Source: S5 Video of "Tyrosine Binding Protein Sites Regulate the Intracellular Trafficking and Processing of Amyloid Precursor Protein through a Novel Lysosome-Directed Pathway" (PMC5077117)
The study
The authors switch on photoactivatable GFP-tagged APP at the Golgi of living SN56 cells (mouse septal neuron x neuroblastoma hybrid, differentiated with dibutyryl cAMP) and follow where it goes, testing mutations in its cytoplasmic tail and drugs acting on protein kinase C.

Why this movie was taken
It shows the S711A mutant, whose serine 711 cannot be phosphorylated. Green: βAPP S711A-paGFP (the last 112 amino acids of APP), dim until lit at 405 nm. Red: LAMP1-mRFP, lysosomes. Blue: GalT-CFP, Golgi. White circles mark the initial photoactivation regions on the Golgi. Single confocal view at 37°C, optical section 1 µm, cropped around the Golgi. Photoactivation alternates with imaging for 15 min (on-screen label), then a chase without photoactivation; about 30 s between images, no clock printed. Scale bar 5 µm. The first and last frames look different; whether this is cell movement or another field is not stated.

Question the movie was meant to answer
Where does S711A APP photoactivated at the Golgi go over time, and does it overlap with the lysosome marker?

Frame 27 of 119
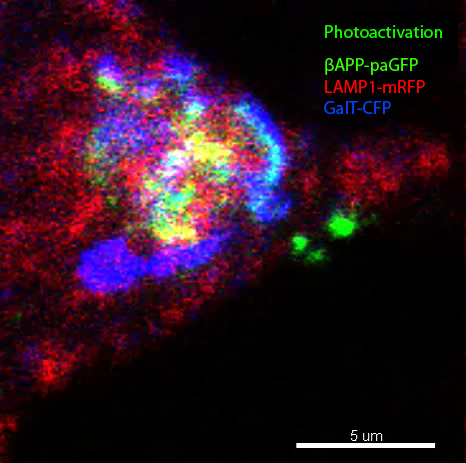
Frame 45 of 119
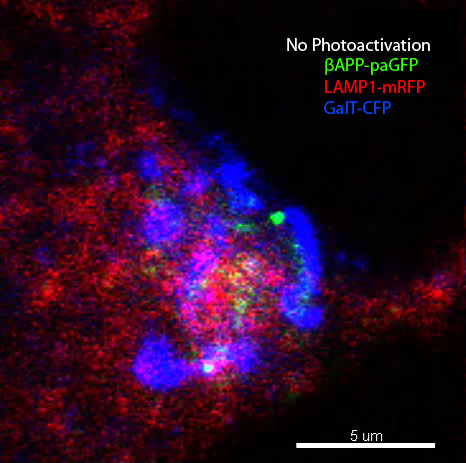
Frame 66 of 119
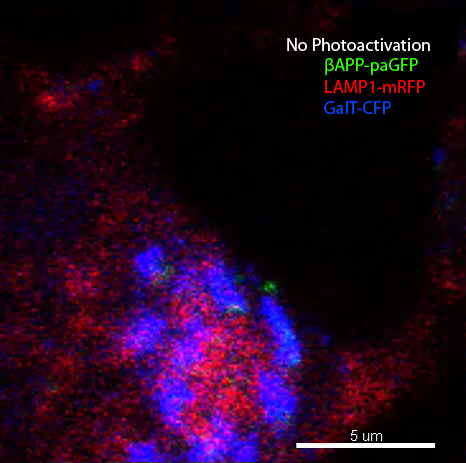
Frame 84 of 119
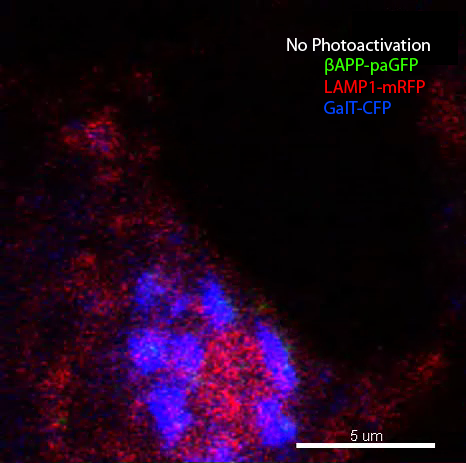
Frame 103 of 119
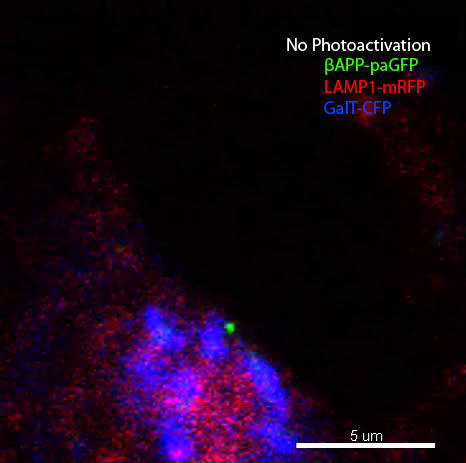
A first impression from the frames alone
One compact APP site at the Golgi gap outlasts nearly all other lit APP. A bright body without clear GalT or LAMP1 appears at the upper tip of the right arm by frame 14. Similar bodies recur at the same landmark at frames 45, 48, 66, 92 and 103, although the bulk of APP cleared by about frame 66. Recurrence at one landmark while the Golgi moves suggests an anchored, degradation-protected site, perhaps a recycling endosome near the centrosome. Continuity is inferred, because the body is often absent from the section.

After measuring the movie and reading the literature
One APP spot beside the Golgi keeps reappearing
In one cell, a bright dot of light-activated APP was seen again and again at the same notch on the Golgi edge after nearly all other lit APP had gone, but the movie cannot show whether it is one lasting body or several passing through, and other APP versions also leave long-lived dots near the Golgi.

The test that matters most could not be run: nothing here follows the spot in three dimensions or marks its compartment. The one substitute, asking whether its absences are explained by focus, came out mostly against.

What is seen is solid, for one site in one cell. Most lit S711A APP disappears: the green total falls from 3762 at frame 28 to 680 at frame 66, about the frame-1 value. A compact body at the notch between the upper Golgi and the right arm appears at frame 12 and is visible in 14 of 14 frames 12-25, 11 of 13 frames 42-54, but only 10 of 65 frames from 55 on, the last at 103-104. It is still bright at frame 103 (R,G,B 35,229,39) and then about 0.3 um wide. It is absent before activation. A position predicted from the Golgi marker alone agrees with late spots to about 0.55 um, while the picture moves about 0.9 um per frame.

During the chase the specimen rocks with a 4-5 frame cycle, unlike the five other movies opened. It is tempting to blame this for the flickering. But spot visibility is not locked to the cycle (p=0.51), and of 20 late frames whose Golgi section matches spot frames well, 14 lack a clear spot. The section match is better in spot frames overall (p=0.013) but not within frames 55-93 (p=0.16). One lasting body therefore stays only somewhat more likely than successive bodies at one site; its continuous early runs and the exhausted Golgi pool favour it, the gaps of 9 and 17 frames do not.

Two points of the original wording fail. The body coincides with GalT in frames 46, 50, 53 and 54, and it is not the only late focus: a dimmer one in the left Golgi lobe is visible to frames 113-115, perhaps CFP bleed-through. Persistent compact bodies are not special to S711A: 5 of 5 other movies have one lasting 22-42 late frames, although 0 of 5 has one clearly at such a notch.

Fig 5, Fig 1 and S1 Fig give only 0- and 15-min results, and the text read does not discuss residual foci. The nearest paper, PMC4237969, reports near-complete clearance within an hour; what remains new is one recurring spot in one cell. Exit hotspots at Golgi tips are known. Anchoring, recycling-endosome identity, centrosome proximity and protection from degradation are untested.

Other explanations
1. Successive carriers or short-lived bodies at one Golgi exit or docking site, about 38%. For: 14 of 20 well-matched late frames lack the spot, gaps of 9-17 frames, and carriers elsewhere leave at hotspots at Golgi extremities (PMC5665954). Against: persistence in consecutive frames 44-50; no departures seen; almost no lit Golgi pool by frames 92-104.
2. Unrelated endosomes, or APP returning from the surface, passing by chance, about 9%. For: the same absences. Against: after frame 66, isolated peaks with green above both red and blue are almost confined to the gap.
3. Autofluorescence, bleed-through or noise, about 3%. Against: not seen in frame 1, saturated, green alone. Bleed-through is plausible only for the second, GalT-positive focus.
4. Aggregated or overexpressed APP-paGFP that is not processed: would be a form of the best explanation and cannot be separated from it.

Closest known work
Nearest: PMC4237969 (opened, passages): same laboratory, cells and method; Golgi-lit APP reaches LAMP1 and is nearly all cleared in 45-60 min. Same: bulk clearance. Left as new: only that, in one S711A cell, a compact spot recurs at one Golgi-edge landmark after bulk clearance.
PMC2994555 (opened, passages): APP-GFP endosomes near the TGN form tubules; S655 (the same site in APP695 numbering) controls retrieval, and S655A goes preferentially to lysosomes. Same: APP bodies beside the TGN. Differs: no lit-pool chase of one body; S655A would predict degradation rather than protection.
PMC5665954 (opened, passages): RAB6 carriers exit at hotspots at Golgi extremities. Same: privileged Golgi-tip sites. Differs: not APP, one-minute movies.
PMC13408501 (abstract only): TGN to Golgi-associated recycling endosome transport, for GPI-anchored cargo.
PMC9303681 (abstract only): APP and BACE1 segregate through Golgi and TGN.

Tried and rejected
Rejected after re-testing: my first reading that the recurrences are mainly explained by rocking. The p=0.005 in a check used an automatic list with weak frames 56-57 and was partly driven by late frames matching worse; with the strict list the effect is weak or absent in frames 55-93 and there is no phase locking. Frames 55-104 are mixed (p=0.118; detrended 0.054; circular shift 0.040).
Local template matching of the gap often locked on wrong Golgi parts. The first registration run returned nothing, repeated in a check. The display-coordinate tracker failed on the main movie (longest track 2 frames), so its counts are not compared between movies. Spot decay could not be fitted: saturated display, varying focus.

